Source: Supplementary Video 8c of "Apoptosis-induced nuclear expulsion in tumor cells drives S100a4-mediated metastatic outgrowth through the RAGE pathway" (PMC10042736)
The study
The authors treat cultured mouse and human cancer cells with drugs that induce cell death, film their chromatin by time-lapse microscopy, and ask what becomes of the chromatin of dying tumour cells and whether it affects neighbouring live tumour cells.

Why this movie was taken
It is one of three movies testing BH3-mimetic drugs, used as canonical inducers of apoptosis, on 4T1 mouse mammary tumour cells. Here the drug is S63845, an MCL-1 inhibitor; the companion movies use navitoclax and venetoclax. Cells are serum-starved. Green is H2B-GFP, a histone fusion that marks chromatin; it is overlaid on a grey transmitted-light image. Single panel; no untreated control is shown. The clock runs from 00:00 to 37:12, most likely hours:minutes, which would be about 12 min per frame over 187 frames. The time of drug addition relative to 00:00 is not stated. The Padi4 genotype is not stated and is presumably wild type. Scale bar 50 µm.

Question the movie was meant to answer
What happens to the chromatin and the shape of 4T1 cells over time under S63845, and in how many of the cells?

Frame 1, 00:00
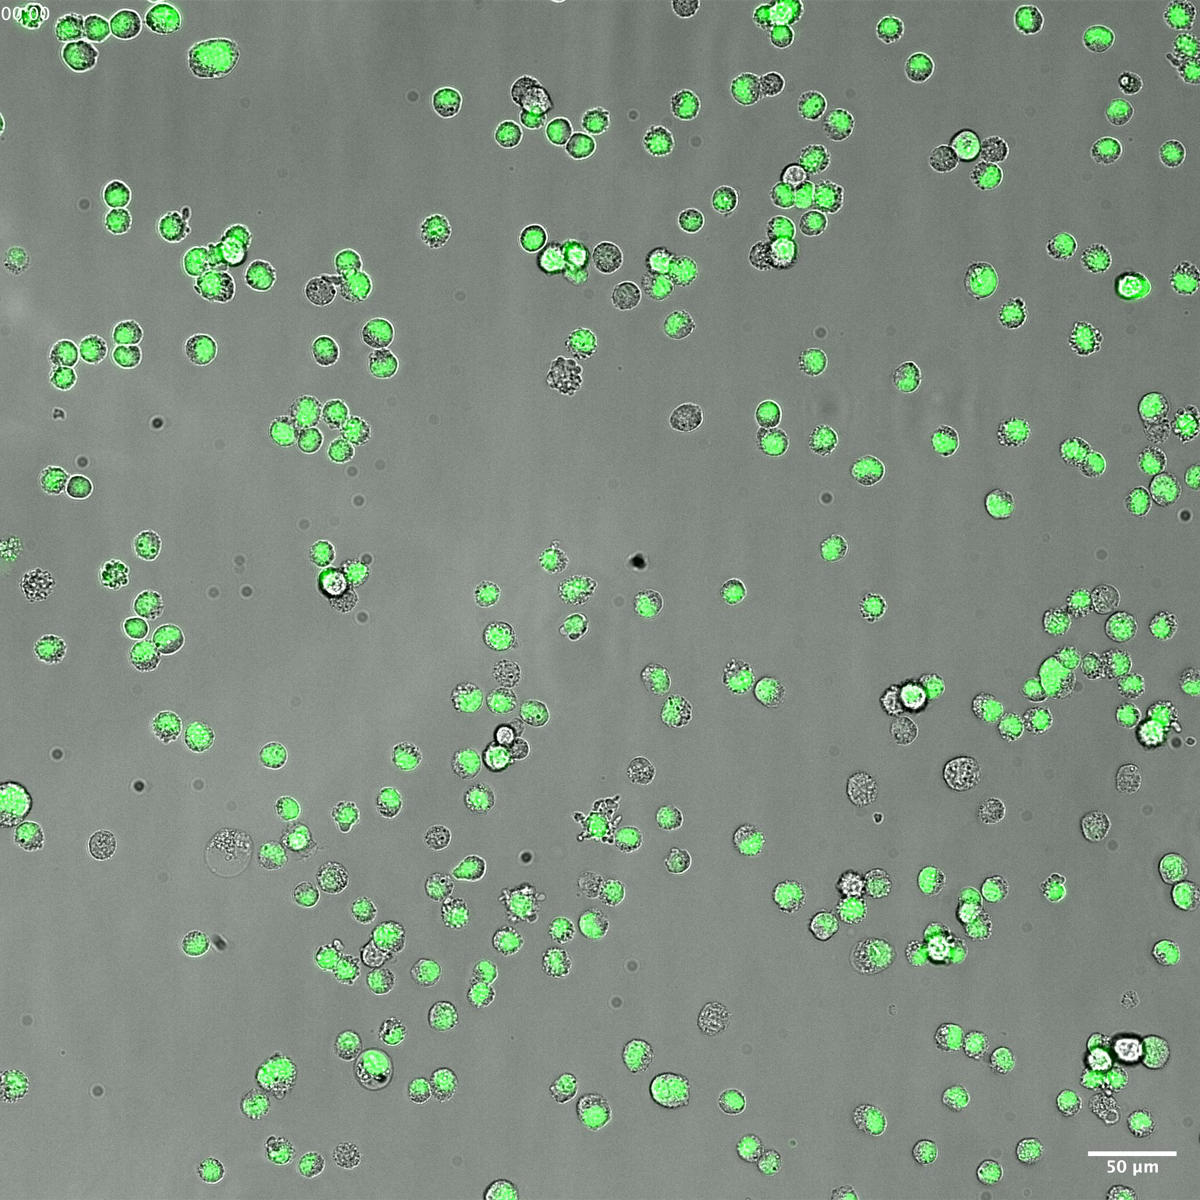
These are 4T1 mouse mammary tumour cells, whose survival depends on the balance of BCL-2 family proteins at the mitochondria. MCL-1 normally restrains BAK and holds activators such as BIM. S63845 occupies the groove MCL-1 uses to do this, and where other guardians such as BCL-XL cannot compensate, BAK and BAX permeabilise the outer membrane. Cytochrome c then escapes, caspases fire, and in classical apoptosis chromatin condenses and fragments while the cell blebs. Serum starvation removes survival signals and probably lowers that threshold. H2B-GFP reports where the chromatin goes: whether it stays compact, breaks up, or swells and leaves the cell.

At the start, most cells keep H2B-GFP in one rounded, often off-centre nucleus inside a clear cell border, so their chromatin is still contained. Nearly all cells are round and unspread, singly or in small clusters, probably because they were recently plated or are poorly attached; roundness alone is therefore no sign of death here. Many have knobbly surfaces, and a few are strongly blebbed with ragged protrusions, so some are already stressed or dying. A minority of grainy cells lack H2B-GFP; they may be non-expressing or already dead. Without the drug-addition time or a control, this early damage cannot be assigned to S63845.

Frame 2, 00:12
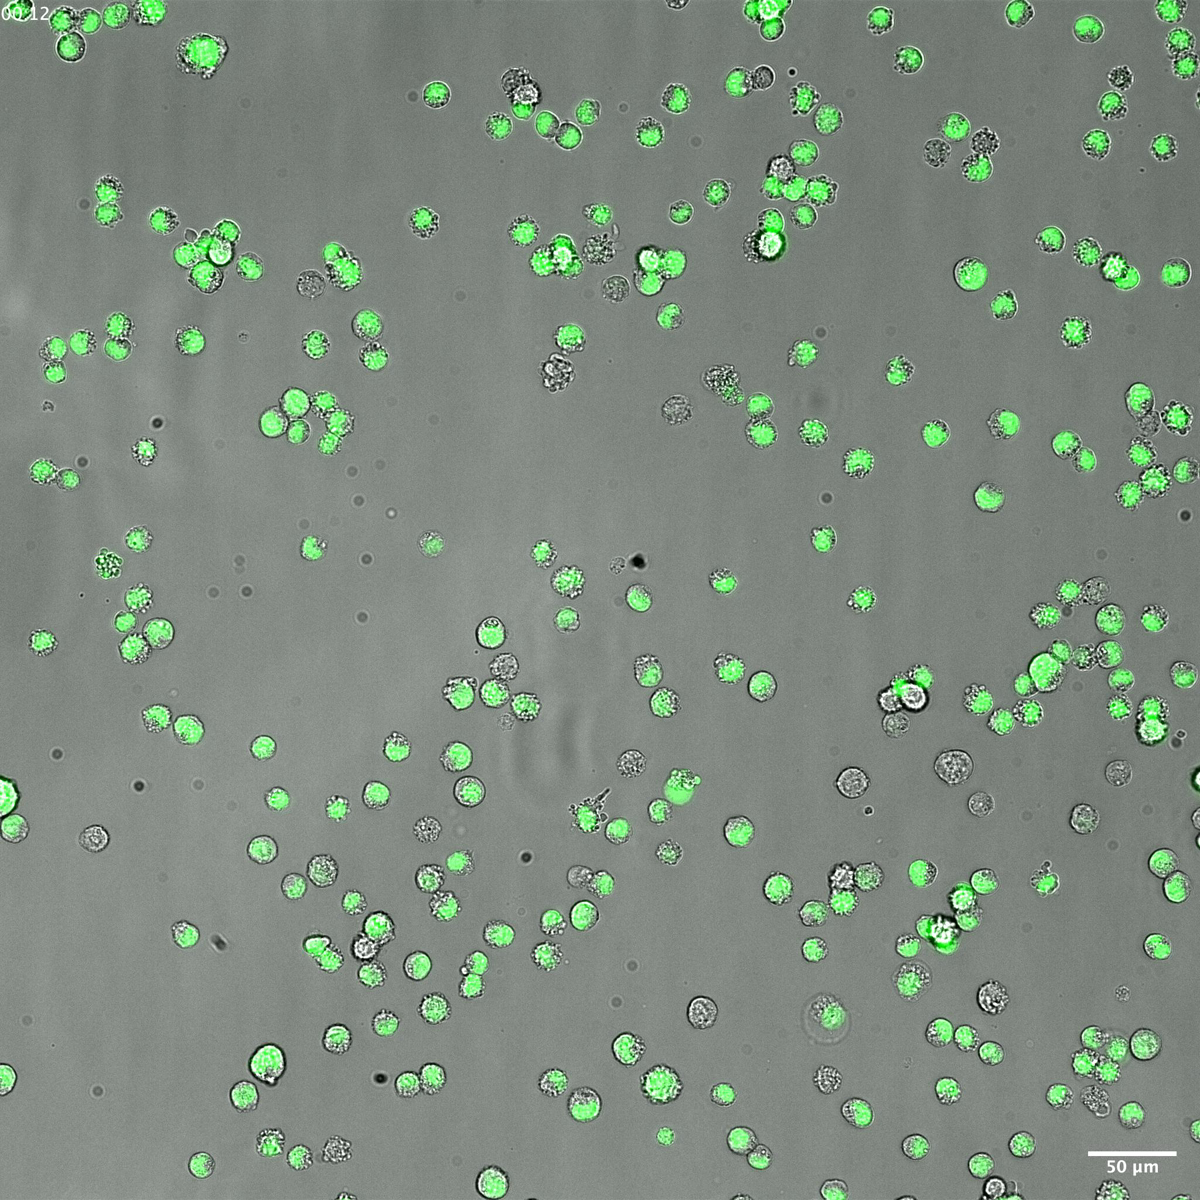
The cells' cortex is active, but their chromatin has hardly changed. Within 12 minutes several smooth, isolated cells have become knobbly all round, while others have lost blebs and rounded off again. Change in both directions suggests cycles in which myosin-driven pressure pushes membrane off the cortex and new actin pulls it back, so the blebbing cells are probably still supplying ATP. Caspase-cleaved ROCK1 drives apoptotic blebbing, but rounded, weakly attached cells also bleb without dying, so blebs alone do not show that MCL-1 inhibition has triggered apoptosis.

In most cells H2B-GFP remains a single mass, with no widespread condensation or fragmentation. Two cells look further along. One sits inside a wide, pale ballooned membrane with its chromatin still within. The other, near the centre, is a ragged, lobed remnant beside a smooth cap filled evenly with H2B-GFP, so its chromatin has probably already left the nucleus and spread into a swollen lobe; histone leaking into a bleb would look similar. Cells are still moving and settling, so neither can be securely traced to an earlier cell, and both may have drifted in already damaged.

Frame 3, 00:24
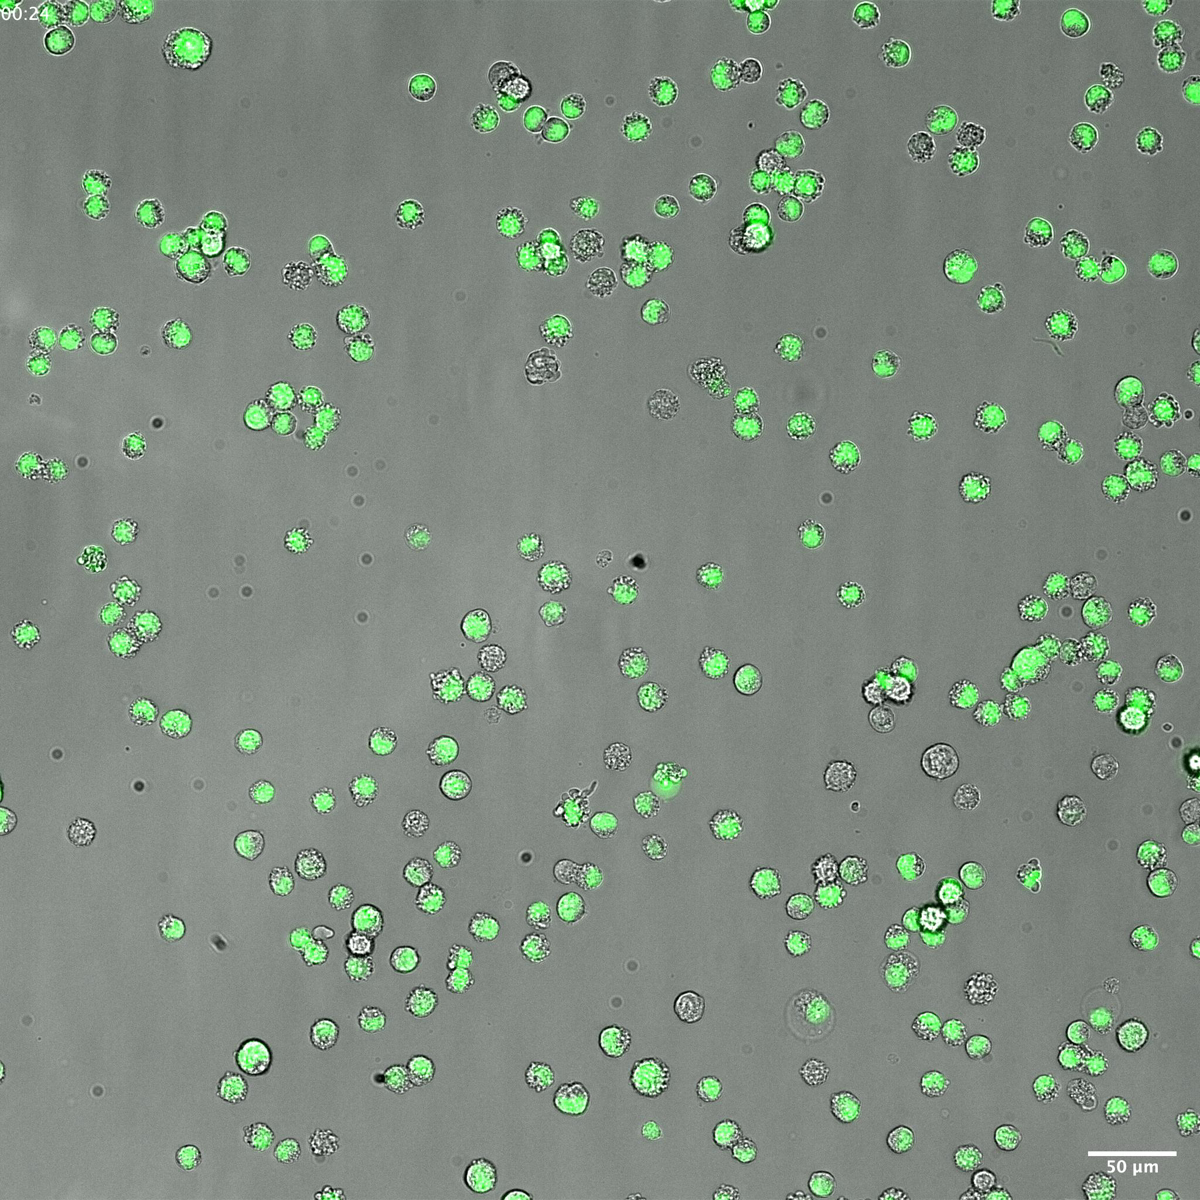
Blebbing is spreading through the population, and over this interval the change runs mostly one way. Several isolated cells that had a smooth border and a clear crescent of cytoplasm beside an off-centre nucleus are now knobbly all round, with H2B-GFP nearer the middle. Cytoplasm has probably been squeezed into blebs around the whole cortex. Only a few cells smoothed off, so the balanced cycling I suggested earlier looks less complete. Early caspase-ROCK1 activity would fit, but so would handling, cooling or weak attachment.

A second cell, in a small cluster, has now acquired a wide, pale balloon, while the first balloon persists. Its membrane has probably torn from the cortex and filled with water as ion control failed, a lytic feature rather than tidy apoptotic fragmentation. H2B-GFP stays compact inside both, so swelling of the cell surface has not yet released chromatin. Most other nuclei remain single masses; their speckling lies beneath refractile blebs and is not evidence of fragmentation.

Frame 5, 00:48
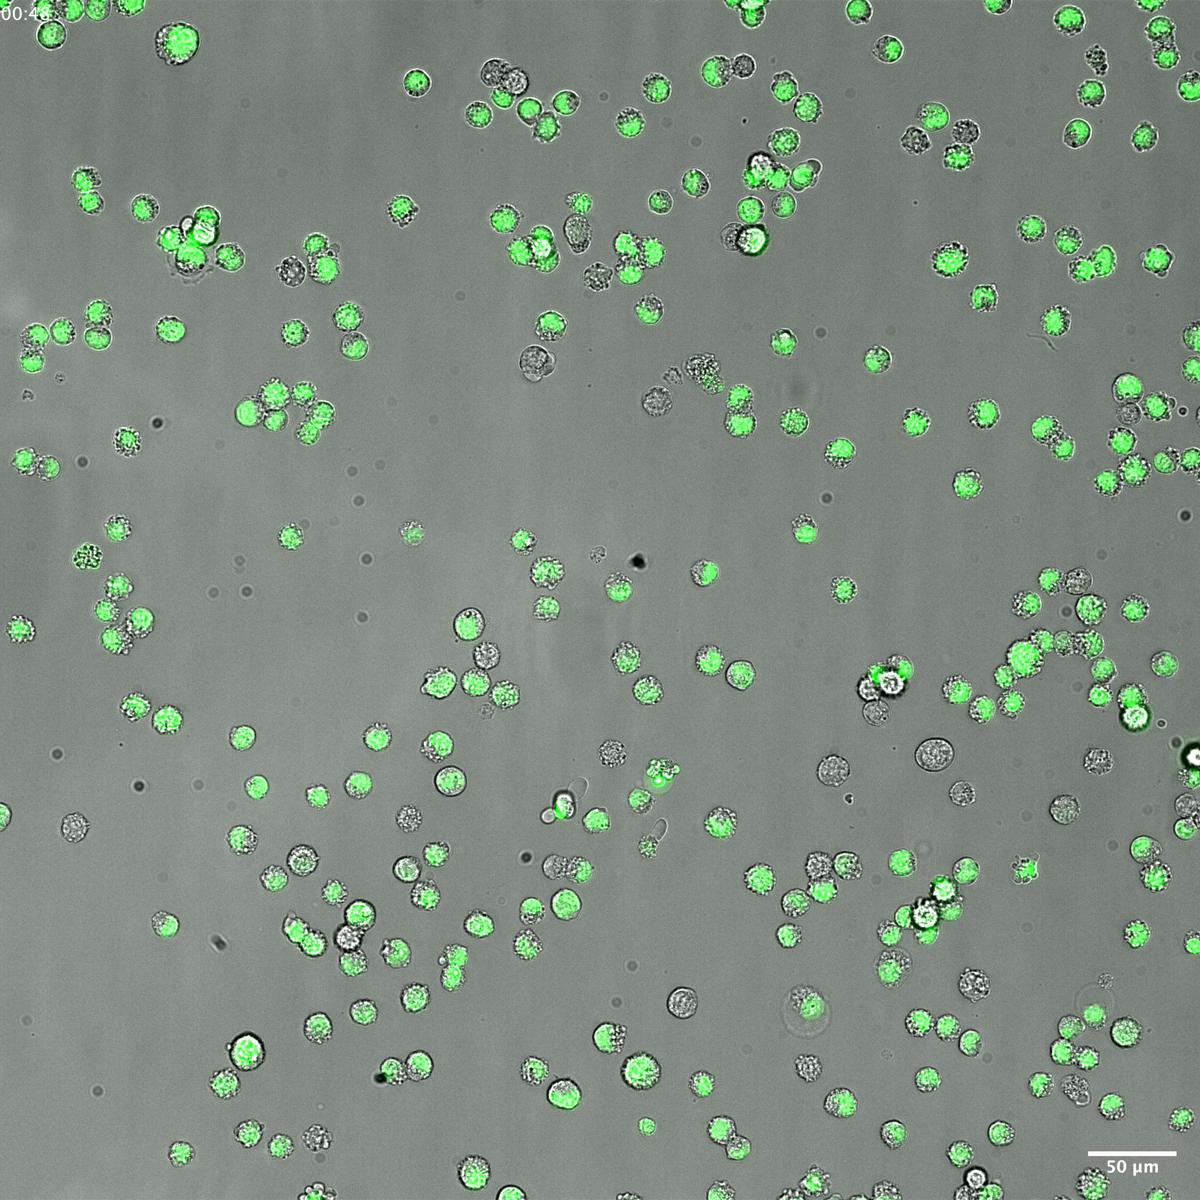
The cells are reorganising their blebs more than advancing toward chromatin breakdown. In several, blebs that ringed the cell have gathered on one side, with the H2B-GFP nucleus pushed to the other, and a few have put out a single large, smooth lobe or a long finger. Probably the cortex has weakened locally, so myosin-driven pressure vents there and cytoplasm flows into that side. Weakly attached living cells also polarise their blebs this way, so it does not by itself indicate apoptosis.

Change again runs both ways: some smooth cells became knobbly, while some knobbly or lobed ones smoothed. The most ragged cell, in the lower middle, has rounded up with a few smooth lobes still attached. My earlier reading of a mainly one-way spread was therefore too strong.

Both ballooned cells persist with chromatin still compact inside, and most other nuclei remain single masses. No wave of nuclear fragmentation is visible, so any MCL-1-dependent death has not yet produced a clear chromatin change in most cells.

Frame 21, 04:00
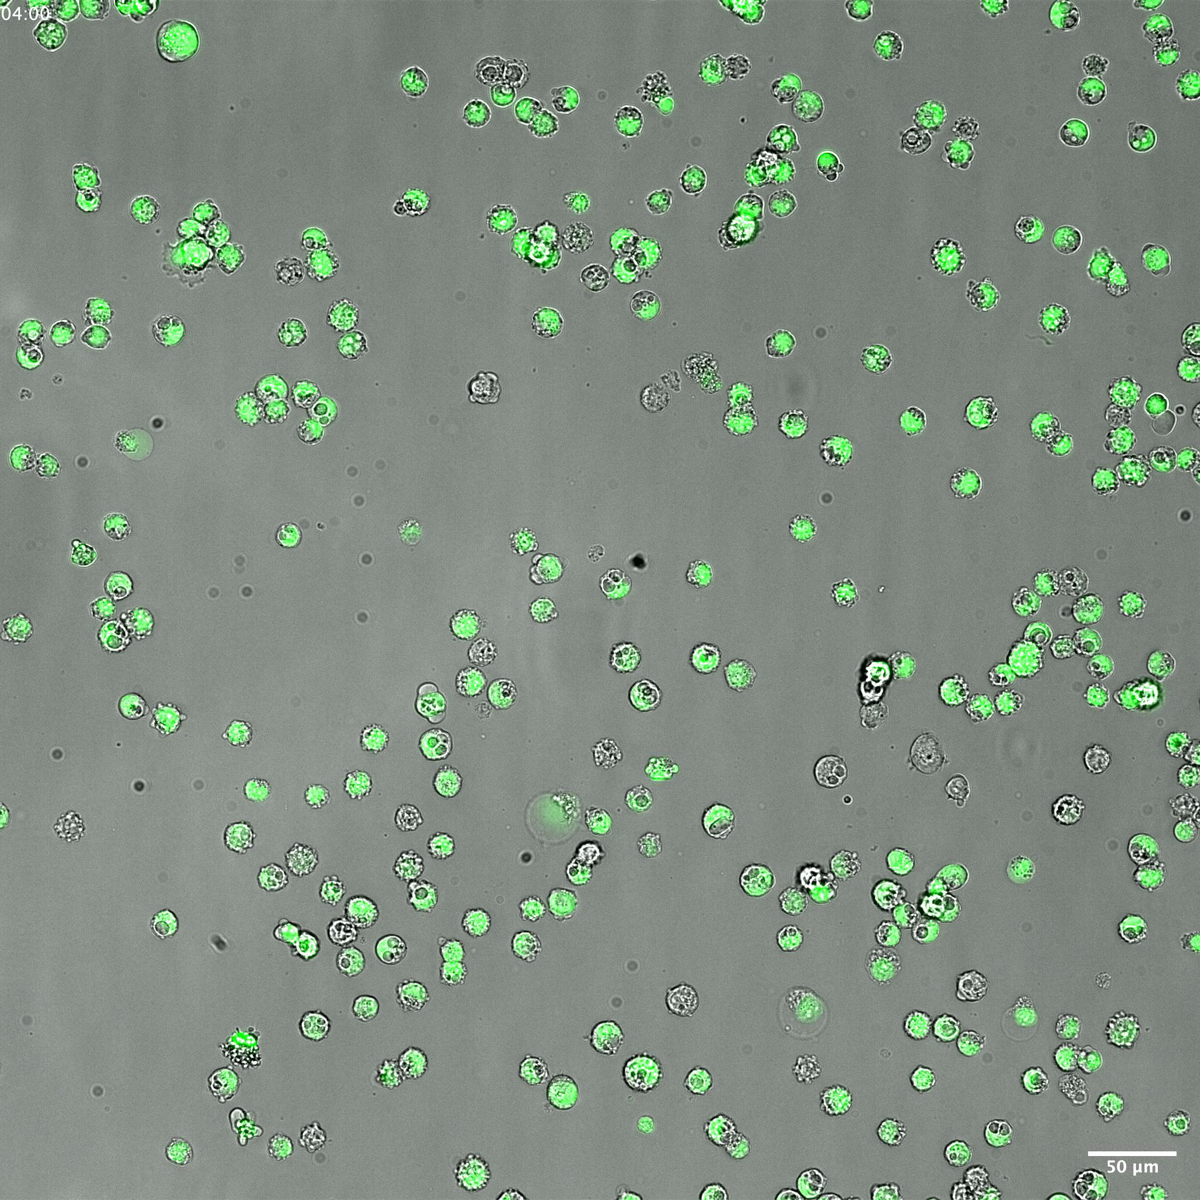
A few dying cells now show where their chromatin goes: it spreads out of the nucleus into a swollen lobe. The ragged, blebbing cell in the lower middle rounds into a bright, compact body by 01:12, and by 01:36 it has burst into a wide lobe of dim, even H2B-GFP capped by grainy cytoplasm. A blebbing cell at the left draws in its lobes, sits as a tight sphere until 03:24, sprouts clear blisters at 03:36, and by 03:48 is a grainy remnant beside the same kind of lobe. A small lobed cell in the right half balloons near 03:24 and fills with haze by 03:48. Blebbing, contraction, swelling, then dispersal fits apoptosis ending in rupture of the membrane and nucleus. Other work on tumour cells calls this nuclear expulsion and places it after apoptotic-body formation (PMC12317086).

Many more cells gain one or more large, clear, round compartments that exclude H2B-GFP and often leave it as a crescent. These are probably vacuoles (swollen endosomes or ER) or big blebs lying over the cell; transmitted light cannot separate them. They build up gradually, without nuclear fragmentation. The two older balloons still hold compact chromatin, so swelling need not release it, and a large smooth cell at the lower left collapses into a ragged cluster with intense, compact H2B-GFP. Without a control S63845 cannot be blamed for either route.

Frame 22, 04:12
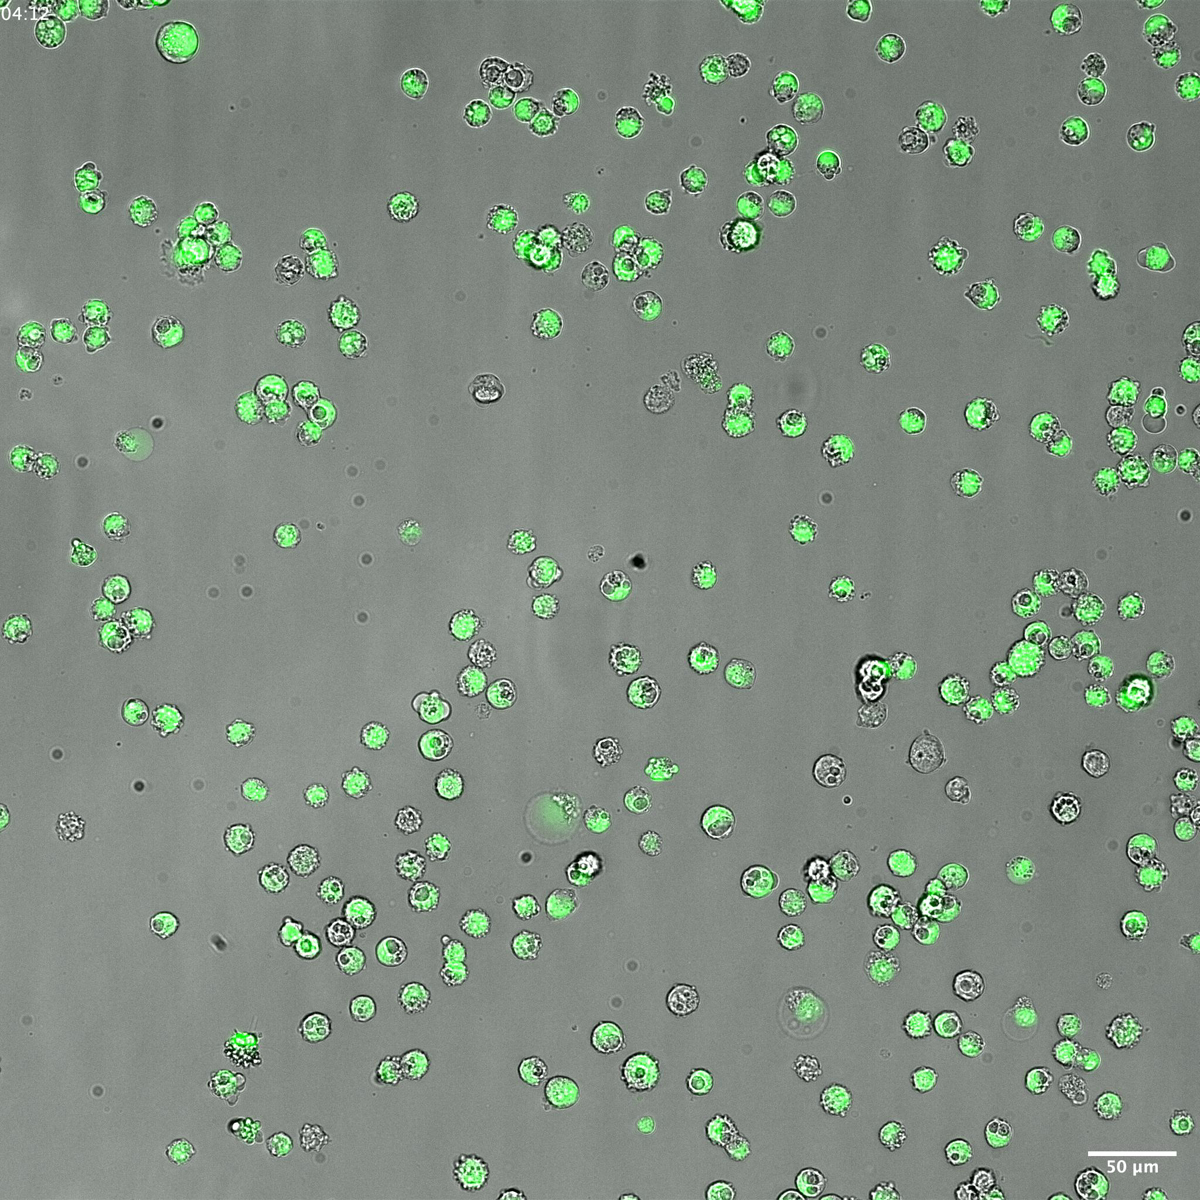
The cells keep reshaping their surfaces, but their chromatin has not taken a new step. One cell at the upper right goes from a side lobe to two smooth lobes at opposite poles, with H2B-GFP still compact between them. A cell at the right edge keeps its large, clear, chromatin-free bleb and gains a small dark lobe on the opposite side. Cytoplasm is probably pushed out where the cortex is weakest, while the nucleus stays behind.

Some clear compartments come or go within this interval: two knobbly cells in the right half gain one, while another in the right-hand cluster turns grainy and loses its own. That is fast for swollen organelles, so at least some are probably blebs seen face-on or brought into view as cells rotate. My earlier description of gradual build-up therefore does not fit them all.

The ballooned cells persist, with no clear new one, and the ragged cell at the lower left stays collapsed with compact chromatin. Death is therefore proceeding cell by cell, not as a synchronous wave.

